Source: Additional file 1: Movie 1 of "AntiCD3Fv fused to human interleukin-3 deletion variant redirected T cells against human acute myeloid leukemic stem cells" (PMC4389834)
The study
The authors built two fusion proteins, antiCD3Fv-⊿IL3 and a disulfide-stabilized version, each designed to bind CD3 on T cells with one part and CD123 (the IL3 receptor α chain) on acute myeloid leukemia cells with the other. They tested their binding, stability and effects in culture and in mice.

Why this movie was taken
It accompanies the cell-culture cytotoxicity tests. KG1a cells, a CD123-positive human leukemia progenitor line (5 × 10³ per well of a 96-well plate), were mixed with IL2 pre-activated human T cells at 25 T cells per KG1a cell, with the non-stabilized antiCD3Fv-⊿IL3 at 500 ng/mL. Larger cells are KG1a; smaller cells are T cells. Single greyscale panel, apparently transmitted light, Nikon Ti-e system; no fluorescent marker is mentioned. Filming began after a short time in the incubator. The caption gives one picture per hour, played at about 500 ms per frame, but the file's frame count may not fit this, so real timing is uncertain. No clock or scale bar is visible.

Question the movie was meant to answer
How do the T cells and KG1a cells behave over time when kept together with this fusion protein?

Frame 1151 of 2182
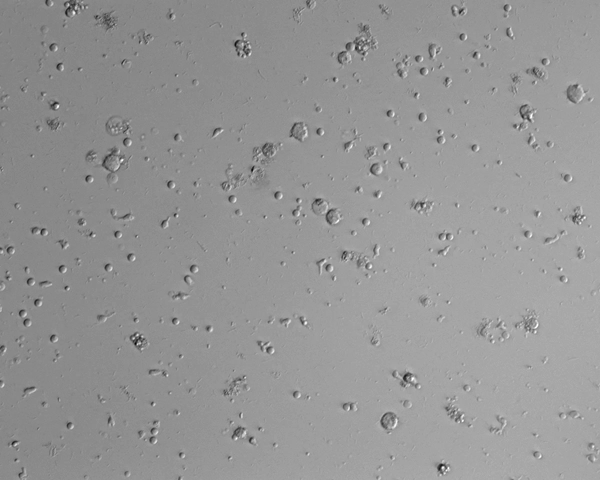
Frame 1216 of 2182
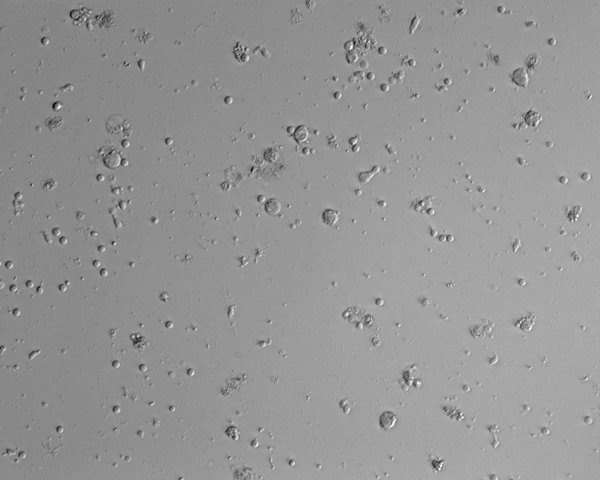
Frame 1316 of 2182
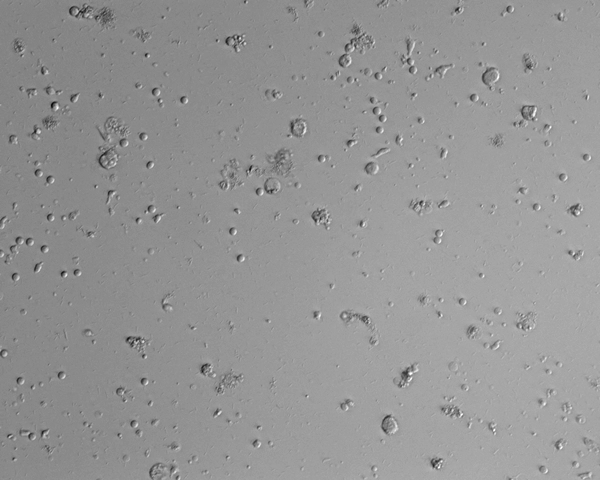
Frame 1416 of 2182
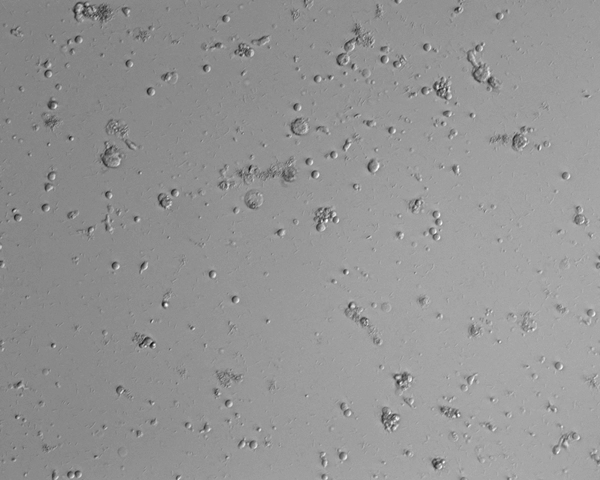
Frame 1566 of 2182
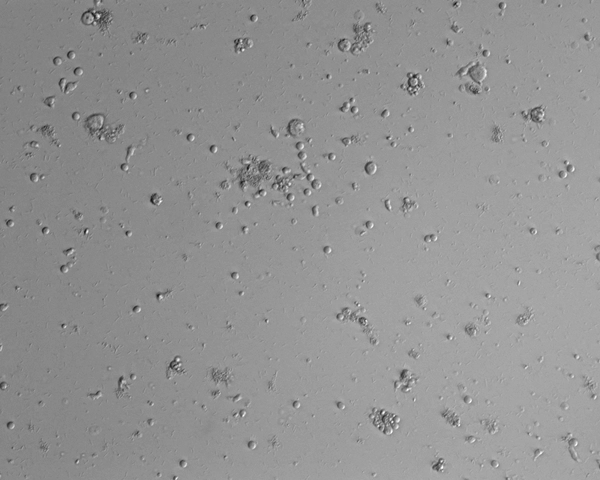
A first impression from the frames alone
KG1a corpses travel several cell widths and end on fixed residues, in different directions. Seen: between frames 1179 and 1216 the elongated corpse goes from beneath its KG1a neighbour to the fixed granular residue below, while that neighbour and the residue hardly move. Between 1489 and 1551 another corpse moves the other way, up and left, onto the central residue, with many small cells around it. Opposite directions argue against one uniform flow or stage shift. Inference: crawling T cells may tow or push corpses, or loose corpses may drift until they meet sticky residue (exposed DNA or adhesive membrane). Either would make dead material gather without phagocytes and could keep T cells busy.

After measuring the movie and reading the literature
Dead leukemia cells shift, some reaching older remains
In a dish where T cells kill leukemia cells, some dead cells shift by up to about three cell widths between hourly pictures, some ending against older remains and some in open ground, but whether T cells moved them, or the remains caught them, was not seen.

What could not be tested comes first. Pictures are an hour apart, so no move was filmed and T-cell contact during a move cannot be scored. There is no T-cell-free movie. A debris-tracer test for flow failed. Small cells were not crowded around the two corpses when they moved (0 of 3 key pictures above the 95th percentile).

What is seen: the file has 44 pictures, each held for about 50 frames. Corpse A, beneath its KG1a neighbour for about ten pictures, next appears about 60 px lower on a faint remnant and stays. Corpse B, in place for about five hours after dying, appears about 55 px up and left and then joins the central remnant. A KG1a cell is about 20 px wide. These positions are by eye; template matching found neither mover (0 of 3 steps). In the same three steps 13 of 15 remnant observations stayed put against a null, so the stage did not shift. That test worked for only 2 of 16 other corpse observations, so I cannot say what share of corpses stays.

Do corpses end on remains? In a by-eye, incomplete list of Movie 1 bodies that shifted about 30 px or more, 5 of 8 did and 3 of 8 stopped in the open. Remains cover 20 to 24% of the field within 35 px. Five of 8 would be unusual (P 0.010 to 0.023), but A and B were chosen because they docked. Without them, 3 of 6 is not above chance (P 0.10 to 0.15; 0.27 to 0.37 at 45 px). Movie 2 adds one relocating corpse that stopped in the open. Remnants are not all fixed either: one wandered and vanished. The reader's two opposite moves are seven hours apart, so direction alone says little about flow.

My best guess, about even odds, is that loosely attached corpses are nudged or briefly towed by crawling T cells and rest where they stick. Passive drift of loose bodies remains a strong rival: a black, apparently inert particle in Movie 2 also moved and then stayed with granular material. Carrier and stickiness are both untested.

The source passages, Figures S1, S2 and 4 show killing, not corpse movement. The nearest paper opened reports IL2-activated NK cells occasionally dragging targets after conjugation; beads carried by amoebae are another precedent. What is left as new is only a descriptive case in two movies. Filming every minute, with dead KG1a without T cells, would decide.

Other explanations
1. Passive drift of loose bodies in local fluid motion or plate movement, then sticking (about 35%). For: still remnants may simply be stuck, so 13 of 15 staying does not exclude it; several fields were imaged hourly; a black, apparently inert particle in Movie 2 moved 17 px in one step and then stayed with granular material for about 16 pictures (n=1). Against: A moved down while two intact KG1a appeared to shift left in the same step (by eye, identities uncertain). Debris tracers gave 0.15 against null 0.08 at 24-25 and 0.11 against 0.10 at 31-32 although self-match was 1.0, so the test is uninformative.
2. Specific delivery to, or capture by, sticky remains such as DNA (about 8%). For: 5 of 8 ended on remains, P 0.010-0.023 at 35 px. Against: selection; 3 of 6 without A and B, P 0.10-0.37; 3 of 8 rested in the open; Movie 2 0 of 1; no DNA marker.
3. Mistaken identity across hourly gaps for A, B or both (about 7%). For: no transit filmed and automatic match failed in 3 of 3 mover steps. Against: vacated and newly occupied sites pair up by eye.
4. Stage shift: excluded for the key steps by 13 of 15 remnants. Held frames make steps look like jumps, a display effect.

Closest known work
Nearest: PMC3945532 (opened, passages). IL2-activated human NK cells stayed attached a mean of 110 min after conjugation (resting 14 min) and occasionally dragged targets (data not shown). Same: activated killer cells moving targets. Different: NK cells in microwells with contact seen. Left as new here: only the by-eye record of knobby KG1a corpses relocating in a T-cell redirection culture, some ending on older remains; the carrier is unseen.
PMC6364505 (opened, passages): Dictyostelium cells carry beads and gather them in clusters; beads still without cell contact. Same physical idea, other organism and cargo.
PMC3312890 (opened, passages): astrocytes gather free-floating corpses and engulf them; a neuron pulls one.
PMC11116446 (opened, passages): simulated passive colloid moved by swimmers; general physics.
PMC4820656 and PMC4011687: abstract openings only, not opened.

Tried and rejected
Whole-field phase correlation: about 0.5 px per hour, apart from one jump of about 24 px between pictures 3 and 4, before these events. Automatic segmentation and wide matching: jumped to lookalikes; not used for rates. Debris tracers: barely above null; no claim about flow. Crude small-cell count: high near A and B but possibly counting corpse knobs; excess vanished after exclusion, though exclusion also removes cells in direct contact. Template match with null: works for remnants (13 of 15), fails for corpses (2 of 16) and movers (0 of 3). Full tracking of all corpses was not achieved; the list of 8 is by eye and biased.

